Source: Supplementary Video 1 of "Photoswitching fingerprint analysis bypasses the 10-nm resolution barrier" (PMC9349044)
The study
The authors build flat DNA origami carrying one fluorophore or binding site (reference), or four at spacings of 18, 9, 6 or 3 nm. They image them by dSTORM (photoswitching Cy5 dyes) and by DNA-PAINT, and ask how the spacing affects blinking and localization.

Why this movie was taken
It is the single-site reference of the DNA-PAINT series, for comparison with the four-site origami. There are no cells; origami are fixed to a coverslip by biotin-Neutravidin. Each carries one docking strand, to which short imager strands with the dye Cy3B (5 nM in solution) bind transiently. A bright spot reports bound imager. Single greyscale panel, total internal reflection illumination, 561 nm excitation. Recorded at 100 ms per frame for 30 min (18,000 images); the file has 6,000 frames. No clock is printed. Scale bar 2 µm.

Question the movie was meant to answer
How do spots from single-site origami appear and disappear, and does their blinking or number change during the recording?

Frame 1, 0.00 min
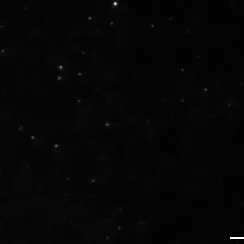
Each DNA origami is a folded DNA sheet held to the glass by biotin-Neutravidin, with one single-stranded docking site that can hold only one imager at a time. Imagers diffusing above it pair with the site briefly and then melt off, so the Cy3B lights up where it is held in the thin evanescent field, while free imagers move too fast to form a spot and only add haze. For typical DNA-PAINT strands at 5 nM, binding lasts from tenths of a second to seconds and a site waits minutes between visits. Because fresh imagers replace bleached ones, blinking should persist unless light damages the docking strands. The recording tests this and sets the one-site baseline for four closely spaced sites.

At this moment a minority of sites is probably occupied: roughly two to three dozen separate, diffraction-limited spots lie scattered on a dark surface, and unoccupied origami are invisible. Spot brightness varies, which could reflect imagers that bound or left partway through the exposure, or uneven illumination. The one outstandingly bright spot may be origami too close to resolve, or imager stuck to the glass. One frame cannot separate these explanations or show any binding kinetics.

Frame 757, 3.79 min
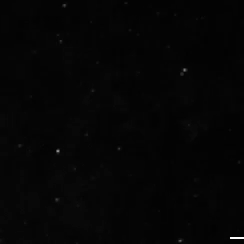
The docking sites are exchanging imagers: strands melt off some origami while fresh ones pair with others. Virtually none of the spots lit at the start has a clear counterpart now, and the occupied set changes almost entirely between sampled moments. The visits are therefore shorter than this sampling, as expected for a short duplex, but individual on and off times cannot be read. Bleaching of a bound dye would also darken a site; the continued appearance of spots elsewhere shows that imager is still being supplied.

Roughly two to three dozen sites remain lit. Fewer are bright now, but counts and brightness fluctuated throughout, so no loss of docking strands is evident.

The outstanding early spot soon vanished, which argues against a long-lived stuck imager, though brief sticking or chance overlap remains possible. One close pair now lies several hundred nanometres apart, too far for one origami, so it probably marks two neighbours occupied together.

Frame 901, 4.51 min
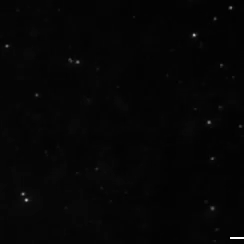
The docking sites keep exchanging imagers at what looks like a steady balance of binding and release. The bright visits seen before have ended, including the close pair, and other origami are lit, with almost no spot traceable from one sampled moment to the next. Roughly two to three dozen sites are again visible. More are bright than before, but the occupied count rose and fell in between, as expected when sites bind independently, so binding is not clearly rising or falling.

With typical association rates at 5 nM, a site probably waits a few minutes between visits, so the failure of earlier sites to relight here is no sign of damage. Such long waits and short visits also imply many more dark origami than lit ones.

Two new pairs sit about a micrometre apart, again too far for one origami, so separate origami were probably occupied by chance. The dimmer spots may be visits cut short within an exposure.

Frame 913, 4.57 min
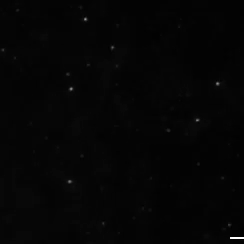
Nearly every docking site occupied a few seconds ago by the labels has emptied, and imagers now light a different set of origami. Both pairs have gone dark and none of the bright spots coincides with an earlier one. If the labels are right, most visits last no more than a few seconds, a tighter limit than before and one that fits a short duplex melting. The file's uncertain timing and repeated images make this provisional, and bleaching could end some visits too.

A few dim spots, the clearest near one corner, reappear at the same place. Each could be an unusually long visit, a quick rebinding or imager stuck to the glass; two sightings cannot decide.

Roughly two to three dozen sites are again visible, with somewhat fewer bright ones, which is within the earlier fluctuation. Loss of docking strands would not switch on new sites so readily, so turnover at a roughly steady occupancy remains the simplest reading.

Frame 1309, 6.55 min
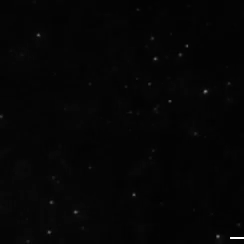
The docking sites have again swapped imagers almost completely: none of the clear spots seen before is still lit, and imagers now hold a different set of origami. The dim corner spot that had reappeared is gone as well, which argues against imager permanently stuck there and favours a longer visit or quick rebinding.

Fewer sites were brightly occupied partway through this interval, and now roughly three dozen are visible. Permanent light damage to docking strands would not reverse like this. With about 30 independent sites lit on average, chance alone should move the count by five or six either way, so neither the dip nor the rise needs a change in binding rate.

Many of the newly lit origami lie in one part of the field, which is probably chance or uneven attachment to the glass, because a single docking site cannot recruit imager to its neighbours. Such slow sampling still cannot give binding times or show whether any site is revisited.

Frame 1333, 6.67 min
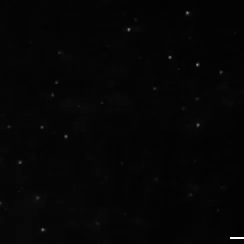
The docking sites have turned over completely again: imagers have left essentially every origami lit before and now hold a different set. Successive distinct images lie about 3 s apart, and so far only about 3% of lit sites have been lit again in the next image, of which roughly a fifth is expected by chance. If departures are independent and random, that puts the typical visit below about a second, tighter than the earlier "few seconds". Bleaching may contribute to that figure. A few sites outlast it: one at the field's edge was equally bright in two successive images and dark in the next, as a spread of binding times, a quick rebinding or brief sticking would allow.

Fewer sites were brightly occupied partway through, then roughly two to three dozen showed again, so docking strands remain available. The crowded area thinned, and lit origami are now more dispersed, which favours chance over locally dense attachment, though weakly. The last stretch looks frozen only because the file repeats an image, so it does not show prolonged binding.

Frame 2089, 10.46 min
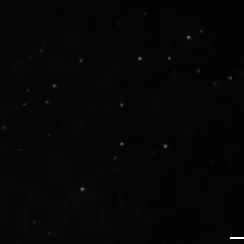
The docking sites stay accessible to imagers after several more rounds of exchange. In the upper part of the field, bright visits became scarce and were nearly absent for several sampled moments; then five or six origami there held imager at once. Docking strands destroyed by light would not recover, so that lull was probably chance. Averaged over the whole interval, though, about 28 sites were lit per image against about 32 in the first minutes, a small drop that is larger than chance in so many images.

About two to three dozen sites are visible again, after a moment when most were dim. One outstandingly bright visit ended by the next sampled moment, so it was not long-lived sticking.

Two spots now lie almost where spots lay at the start of this interval, a bright one and one that was then very faint, with neither lit in between. Both sit roughly 0.15 µm off, but the origami as a whole show no drift of that size, so this shift is scatter in locating the spots or a sign of two different neighbours. They are candidates for revisited sites and no more, since a repeat visit caught at any one instant should be rare.

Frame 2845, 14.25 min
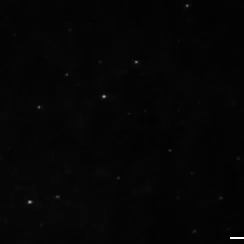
Imagers keep finding docking sites, but fewer sites are occupied on average than in the first minutes. About 25 are lit per image over this interval, against about 32 early on. One image of about two dozen could be chance; a fall of a fifth held over some 75 images is not. The spots that do light are as bright and as sharp as before, so weaker illumination or lost focus does not explain it. Docking strands damaged by light, origami coming off the glass, or a fall in free imager would each lower the rate of new visits while leaving each visit looking the same; this movie cannot tell them apart. In other DNA-PAINT experiments, light-driven damage removes docking strands when oxygen is not scavenged [PMC6321339].

The labelled origami still changed almost completely at every sampled moment, and none lit at the start is clearly lit now.

A few close pairs lit briefly, again too far apart to share one origami. The two possible revisited sites are dark and did not clearly relight, so revisiting remains unproven.

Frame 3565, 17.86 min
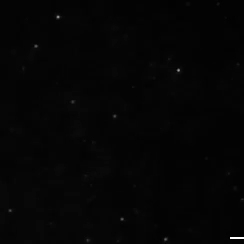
Imagers still find docking sites, yet the lower average of the last interval has persisted: about 24 to 25 sites are lit per image here, against about 32 in the first minutes. Single images swing widely around that mean. About thirty sites are visible now, many of them dim, after a moment when the central area was nearly empty and a later one when about a dozen origami there were lit. Such swings fit independent visits to sites that mostly wait dark, while the lower mean shows that new visits have become rarer. The brightest visits still reach about the same brightness, and one outstanding one had ended by the next sampled moment, as expected for a reversible duplex.

One origami right of centre resembles a revisited site: it was moderately lit at the start, dark at the next sample, then a spot lit nearby. The second spot lay about 0.3 µm away, so a neighbouring origami is the likelier source. A few sites instead held imager through three successive images, about 6 s, so a minority of visits, or of imagers stuck to the glass, far outlast the rest.

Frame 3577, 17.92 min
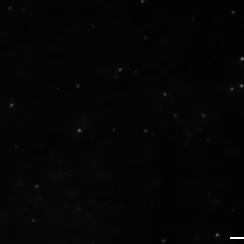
The docking sites turned over almost completely twice in a few seconds by the labels, and no clearly lit origami stayed bound through to the end. The changes cannot be read as sub-second steps, because the file repeats images: the distinct ones lie about 3 s apart. Over the movie so far, only about 2% of lit sites beyond chance are lit again 3 s later, so the typical visit is shorter than about a second. That agrees with about 0.35 s measured for Cy3B imagers on other single-site origami [PMC11399092], though strand and buffer differ. Bleaching may shorten some visits too.

One origami in the lower left part of the field was faint, then bright at the same place, then dark. Imager may have arrived late in the first exposure and stayed, or rebound, but a chance neighbour is possible.

Roughly two to three dozen sites are lit again, including three bright ones near the right edge that probably bound independently. Docking strands remain available; so short a stretch cannot show whether visits are still becoming rarer.

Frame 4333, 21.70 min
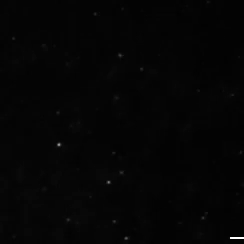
Imagers continue to pair with docking sites and melt off, at a rate that keeps edging down. Virtually no clearly lit origami persists from one sampled moment to the next, and no new candidate for a revisited site appears. About two dozen sites are lit now, most of them dim, and the interval averages about 23 per image, against about 32 in the first minutes. Bright visits were scarce twice partway through but returned, and the brightest spots show that Cy3B excitation and focus are holding.

The area right of centre had several bright sites and then one outstanding visit that ended by the next sample; for the last few samples it has held only a few, mostly faint ones. A lull in so small an area can be chance. The long-term fall is similar in all parts of the field, which points to something shared, such as light dose or free imager, and not to one damaged patch.

Visits of under a second and typical waits of a few minutes would imply several thousand mostly dark origami here. Neighbours would then often lie within a fraction of a micrometre, which weakens the earlier revisit candidates.

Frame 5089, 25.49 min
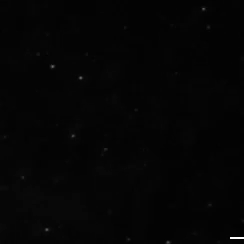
Imagers still pair with docking sites and melt off, with nearly the whole bound set replaced at every sampled moment. The clear exception came early in the interval: one spot near the centre lit very brightly, then stayed several-fold dimmer at the same place for about 18 s before going dark. That is far longer than the usual visit, so it may be imager stuck to the glass or an unusually stable binding. The drop from bright to dim would fit two dyes becoming one, which a single docking site should not hold.

After only about fifteen visits were evident, mostly faint, roughly twice as many showed at the next sample, several of them bright and along the left side, so that dip was mostly a chance shortage of binding. The area right of centre regained bright visits before darkening again, so at least some docking strands there still work.

About two dozen sites or slightly fewer are visible now, only about six of them bright. The interval averages about 22 per image, roughly 30% below the first minutes. Chance cannot produce so steady a fall, although the sites that remain clearly continue to bind.

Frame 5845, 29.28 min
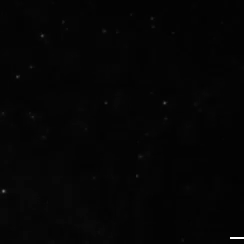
Near the end of the recording by the labels, the docking sites still capture and release imagers in the same manner as at the start, but less often. About 21 sites are lit per image over this interval, roughly a third fewer than in the first minutes, while each visit is as bright as before. Lit origami fell to perhaps fifteen partway through, then recovered, with several bright visits along the way; now roughly two to three dozen are visible, mostly dim. These swings ride on the lower mean and do not reverse it, so a slow loss of working docking strands, or of free imager, remains the reading.

Each sampled moment shows an almost wholly new set of bound origami, with no convincing revisit. Two or three spots lit together near the centre lay several hundred nanometres apart, so they were separate origami. The lower right is now nearly empty but had visits shortly before, which fits chance.

Fresh imagers evidently sustain the blinking despite bleaching. A four-site origami should be visited about four times as often if its sites bind independently; these frames cannot measure the individual on and off times needed for that comparison.

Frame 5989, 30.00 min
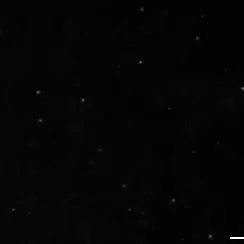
Single-site origami end the recording still exchanging imagers, but at about two thirds of the early occupancy. The last three minutes average about 20 lit sites per image against about 32 in the first three. About two dozen sites are lit now, roughly ten clearly, after a moment when perhaps fifteen or fewer were visible and another when most visits were faint. The nearly empty lower right has several visits again, so docking strands there remain available.

The bound set again changed almost completely at each sample. One origami near the lower right corner was lit at the same place about 6 s apart but was dark in the image between, so imager probably left and another paired there, unless a close neighbour lit or the dye itself blinked. A second, left of centre, stayed lit through five successive images, about 12 s, growing brighter before it vanished. With typical visits under a second, that should not happen by ordinary melting, so sticking to the glass, repeated rebinding or a neighbour joining in is likelier. Two bright visits in succession, upper centre, lay about 0.7 µm apart, so they were probably different origami.

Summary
Each DNA origami is held on the glass and offers one docking strand. An imager pairs with it, its Cy3B appears as a spot in the evanescent field, and the spot vanishes when the duplex melts or the dye bleaches. The supply in solution then allows another visit.

Distinct images lie about 3 s apart, and only about 2% of lit sites beyond chance are lit again in the next one, so typical visits last less than about a second. A minority, such as one near 22.6 min and one near 29.8 min, hold for 12 to 18 s and may be imager stuck to the glass. Occupancy swings from image to image as independent binding predicts, and local lulls refill. Beneath the swings it falls steadily: about 32 lit sites per image in the first three minutes, about 25 near the middle and about 20 in the last three, a loss of roughly 37%. Spot brightness and sharpness do not change, and the fall is similar across the field. New visits therefore become rarer while each visit looks the same.

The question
The movie answers partly. Spots appear at scattered origami and are usually gone by the next distinct image; the closely spaced samples at 4.51–4.57 and 17.86–17.92 min show this best. Blinking continues to 30.00 min and looks the same spot by spot, but the number of spots declines by over a third, too steadily for chance. Fading light or lost focus does not explain it. Loss of docking strands is a good candidate, because light-driven damage is known in DNA-PAINT without oxygen scavenging [PMC6321339], but the movie does not show the cause. Individual on and off times cannot be measured, because images are about 3 s apart and dark origami are invisible.

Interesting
1. About three quarters of spots are less than half as bright as the brightest ones. Visits cut short by the 100 ms exposure explain part: with visits of 0.35–0.8 s, roughly a fifth to under a half of lit images would be partial. Uneven illumination, sites at different depths or compression may add to it. Raw traces at full frame rate would test it.

2. Sites do seem to be revisited, but rarely. Across all images, spots more than a minute apart coincide about 20% more often than chance, within about 0.1 µm and with no visible drift. The same test gives about three times the excess per spot in the 18 nm four-site movie and two and a half times in the 3 nm one, as more docking strands per origami would predict. Single coincidences, such as those at the left edge and left of centre, are too common by chance to prove a revisit. A permanent second dye on each origami would identify them.

3. The steady decline also appears in those two four-site movies, by about 40 to 45%, so it is not peculiar to one site. Docking-strand damage, loss of free imager or origami leaving the glass could each cause it (moderate confidence that the fall is real, low for any one cause). Moving to an unexposed field at the end, adding fresh imager, and comparing oxygen-scavenged buffer would separate them.

